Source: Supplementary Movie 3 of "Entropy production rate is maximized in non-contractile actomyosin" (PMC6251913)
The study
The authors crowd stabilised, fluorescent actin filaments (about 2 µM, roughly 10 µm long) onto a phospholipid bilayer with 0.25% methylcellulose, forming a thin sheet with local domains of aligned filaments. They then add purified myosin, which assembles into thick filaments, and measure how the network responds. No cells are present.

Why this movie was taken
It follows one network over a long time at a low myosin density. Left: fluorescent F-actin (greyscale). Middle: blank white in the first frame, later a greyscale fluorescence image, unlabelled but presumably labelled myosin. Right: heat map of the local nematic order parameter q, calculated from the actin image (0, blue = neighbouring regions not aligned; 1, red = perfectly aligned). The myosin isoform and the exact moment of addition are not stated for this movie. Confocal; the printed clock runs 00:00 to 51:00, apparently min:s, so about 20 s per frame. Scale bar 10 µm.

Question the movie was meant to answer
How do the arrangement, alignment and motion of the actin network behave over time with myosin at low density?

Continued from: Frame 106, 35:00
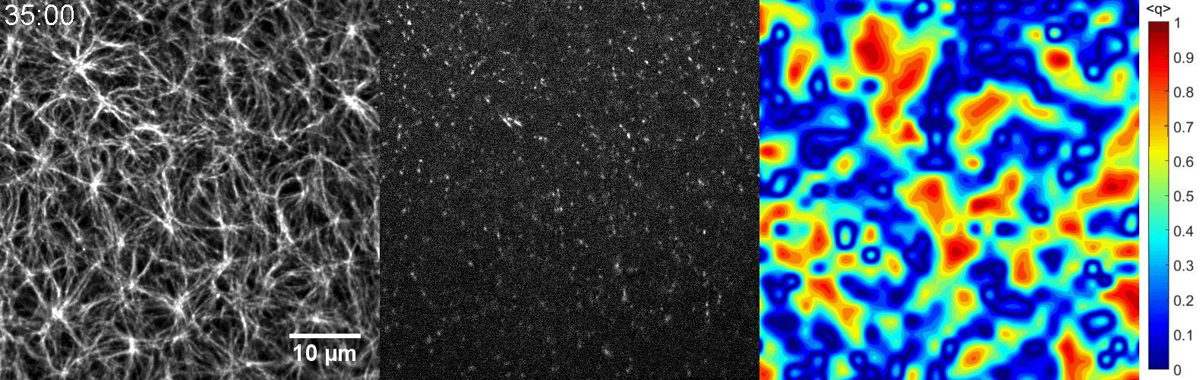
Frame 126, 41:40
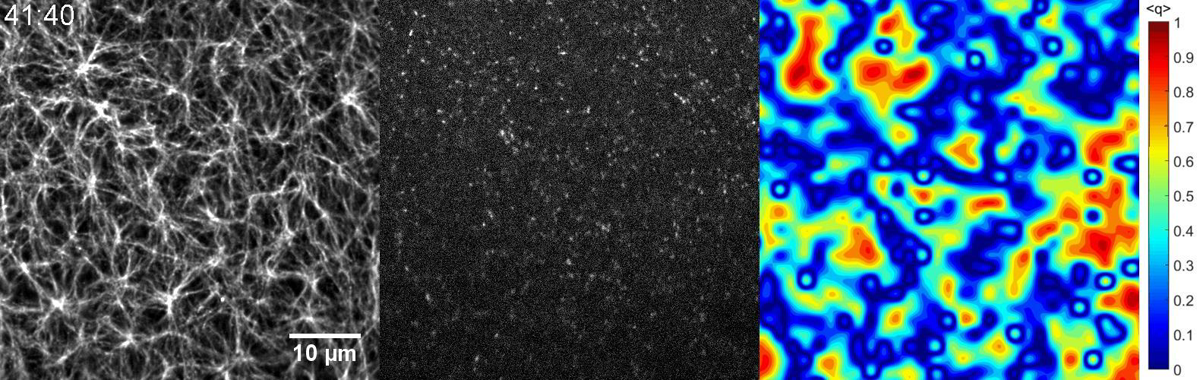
Local contraction gives way to fraying, and the sheet keeps compacting while it loses order. The myosin cluster over the bundle below the upper-left asters is tightest until about 36:40, then breaks into smaller, dimmer puncta spread over 2–3 µm. From about 37:00 a round, actin-poor gap opens beside it and stays. Motors may have pulled filaments out of this spot and then separated or detached, though a weakened bundle could also part passively. The dense aster about 6 µm from the strong upper-left one is one of the original asters, still intact and shifted by only 1–2 µm; a thick bundle leads from it toward the middle. A second group of puncta, prominent at 40:40–41:40, collects near the right-edge aster.

Elsewhere actin reshapes partly reversibly. The aster left of centre stretches into a short bundle around 37:20–39:20, then looks compact again. Surviving asters move about 1 µm in these minutes and draw together by another 5% or so in area.

Alignment keeps falling, to a mean q of about 0.33, and the lower half now loses order too, including its large lower-left domain. The aligned domains flanking the upper-left aster last longer, probably because its rays run parallel there, and the right edge stays ordered. So order is being lost overall, not just relocated.

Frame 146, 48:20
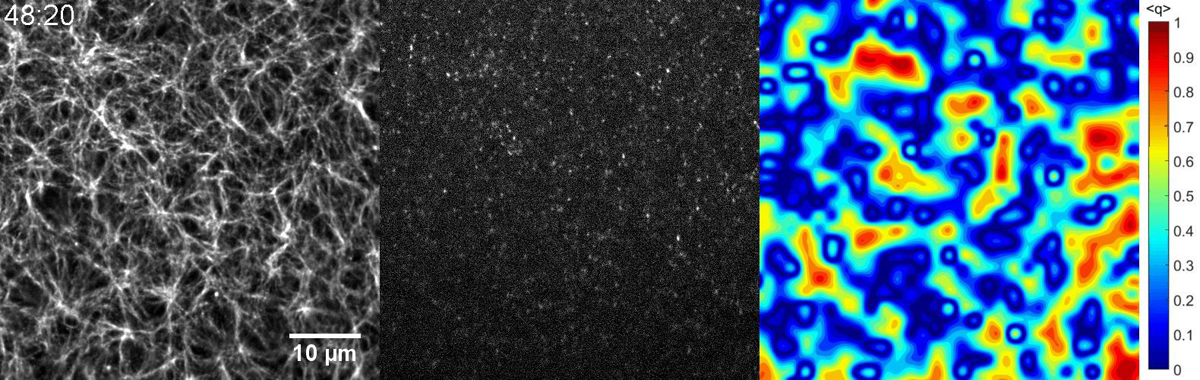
The actin network is now losing even its most durable asters, by unpicking and rebundling on top of a slow compaction. The strong upper-left aster keeps a sharp core through 44:00, then softens, and by 48:20 its rays form a loose tangle. The aster beside it has lost its radial form and continues as an oblique bundle, with the actin-poor gap still open next to it. Several lower-left cores fade, though some can still be made out. Slight defocus may dull them, but would not explain the kinked bundle that becomes distinct right of centre from about 45:00.

Presumed myosin puncta stay along the oblique bundle, and a short row appears near the upper-left aster at 47:20, after softening had begun. Sparse motors could be pulling filaments out of the core unevenly, but the row is too late and brief to show cause; passive slackening remains possible. Puncta are by now fewer and dimmer than at 35:00, through detachment, bleaching or both.

The aligned domain on that aster's left flank weakens after 45:00. The one on its right fluctuates but is strong at 48:20, and right-edge domains reshape and last. Across the sheet, mean q has slipped to about 0.32, so the remaining order is confined to fewer patches.

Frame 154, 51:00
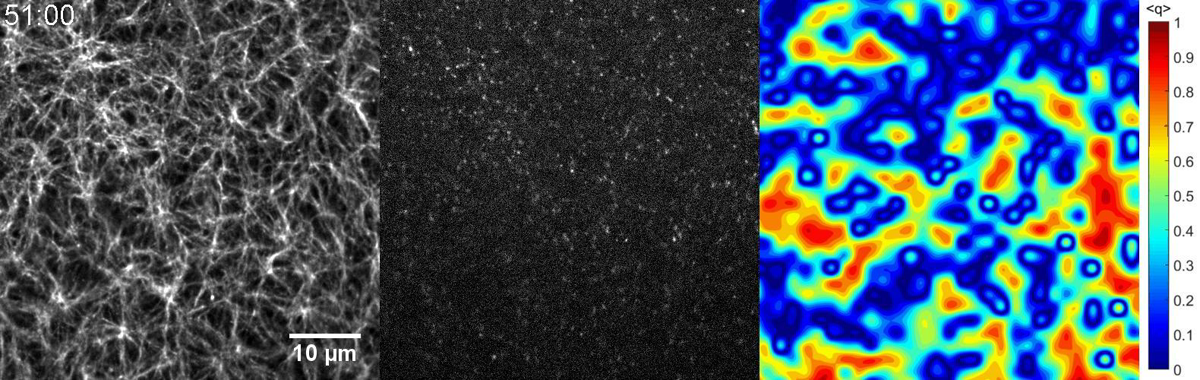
The actin network ends the movie still being rebundled, slightly compacted but not collapsed. The oblique bundle beside the former upper-left aster is distinct at 48:20 but gradually frays, and by 51:00 a mesh of short, crossing strands replaces it. Presumed myosin puncta form a short row along it at 49:20, then become more scattered as it loosens. Motors may have pulled its filaments apart and lost their shared track, but passive loosening followed by myosin release fits equally well.

The kinked bundle right of centre also loses definition. Several lower-left aster cores remain recognisable at 51:00.

Aligned domains persist near the right edge and broaden at the left, but they are exceptions: mean q has fallen from about 0.42 at the start to about 0.31, and the strongly aligned area has roughly halved. Across the movie, after a quiet period of about 13 minutes, myosin accumulates, actin motion rises more than tenfold, the original asters are displaced, and order declines, with one bundle contracting locally. Without a long motor-free control, this movie cannot show how much of that the myosin drives.

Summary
Crowding holds stabilised actin filaments in a thin sheet on the bilayer, where myosin thick filaments can bind several at once and pull. The sheet begins (00:00) as asters joined by bundles, probably built by crowding alone. From about 04:00, presumed myosin puncta show through the fading soluble haze. Their number rises about fourfold from 06:40 to 28:20, to roughly 0.1 per µm². Bright ones often stay for minutes, one of them for about 27; faint ones mostly turn over within a frame or two. Through 13:00 the asters stay still, so these motors pull too weakly or their forces are balanced. From 13:00–17:00 actin starts to creep in both halves, from about 0.01 to 0.1 µm/min by 27:00 and 0.2 after 36:00. One row of myosin closes up from about 13 to 2–3 µm between 25:00 and 35:00, a local contraction, and then frays beside a gap in the actin. Between 28:00 and 36:00 most original foci leave their sites, and after 44:00 even the strong upper-left aster loosens. Surviving asters have drawn together by about 14% in area by 42:00. Motors pulling unevenly probably drive much of this, though slow relaxation could contribute.

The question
The movie answers most of this. Arrangement: a static array of asters gives way to curved bundles and crossing strands; dense spots stay about as numerous but move and lose their radial form. Alignment: mean q holds near 0.4 until about 28:00, apart from patch-by-patch fluctuation, then falls to about 0.31 by 51:00. The loss starts in the upper half, and the lower half follows after about 36:00. Motion: actin accelerates and then levels off, with a slow net compaction but no collapse. In another movie of the study, a similar sheet of asters also loses order first and then gathers into a few dense foci; this sheet goes through the first stage only. Myosin's role is not isolated, because there is no long motor-free control, the isoform and addition time are unstated, and the myosin label is presumed.

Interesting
First, asters dissolve and order falls where motors might be expected to focus them. Myosin may be buckling and unpicking asters built by crowding. I am confident of the loss, not of its cause. Motor-free, ATP-depleted and blebbistatin-treated sheets (if the isoform is sensitive) would test it, with labelled barbed ends showing core polarity.

Second, there is a long delay before remodelling. Motor density could have to build up: in a closely similar non-muscle myosin assay, networks contracted strongly only above 0.56 thick filaments per µm² (PMC5007339), several times the density counted here, although detection may differ. In that assay blebbistatin held the motors off until light inactivated it, so fading inhibition is another possibility if the drug was used here; the background does not say. Confidence is moderate for a sub-threshold density, low for what sets the delay. Titrating myosin and varying laser dose would separate these.

Third, myosin in one row converges from both ends while the aster at one end keeps its place along that line. Motors may be sliding opposed filaments together, or walking along a polar bundle and stalling where tracks meet. I am confident of the movement, less of the mechanism. Elsewhere, puncta show little or no preference for dense actin, and the longest-lived may simply be stuck to the membrane. Faster two-colour tracking, with an actin-free bilayer control, would test it.

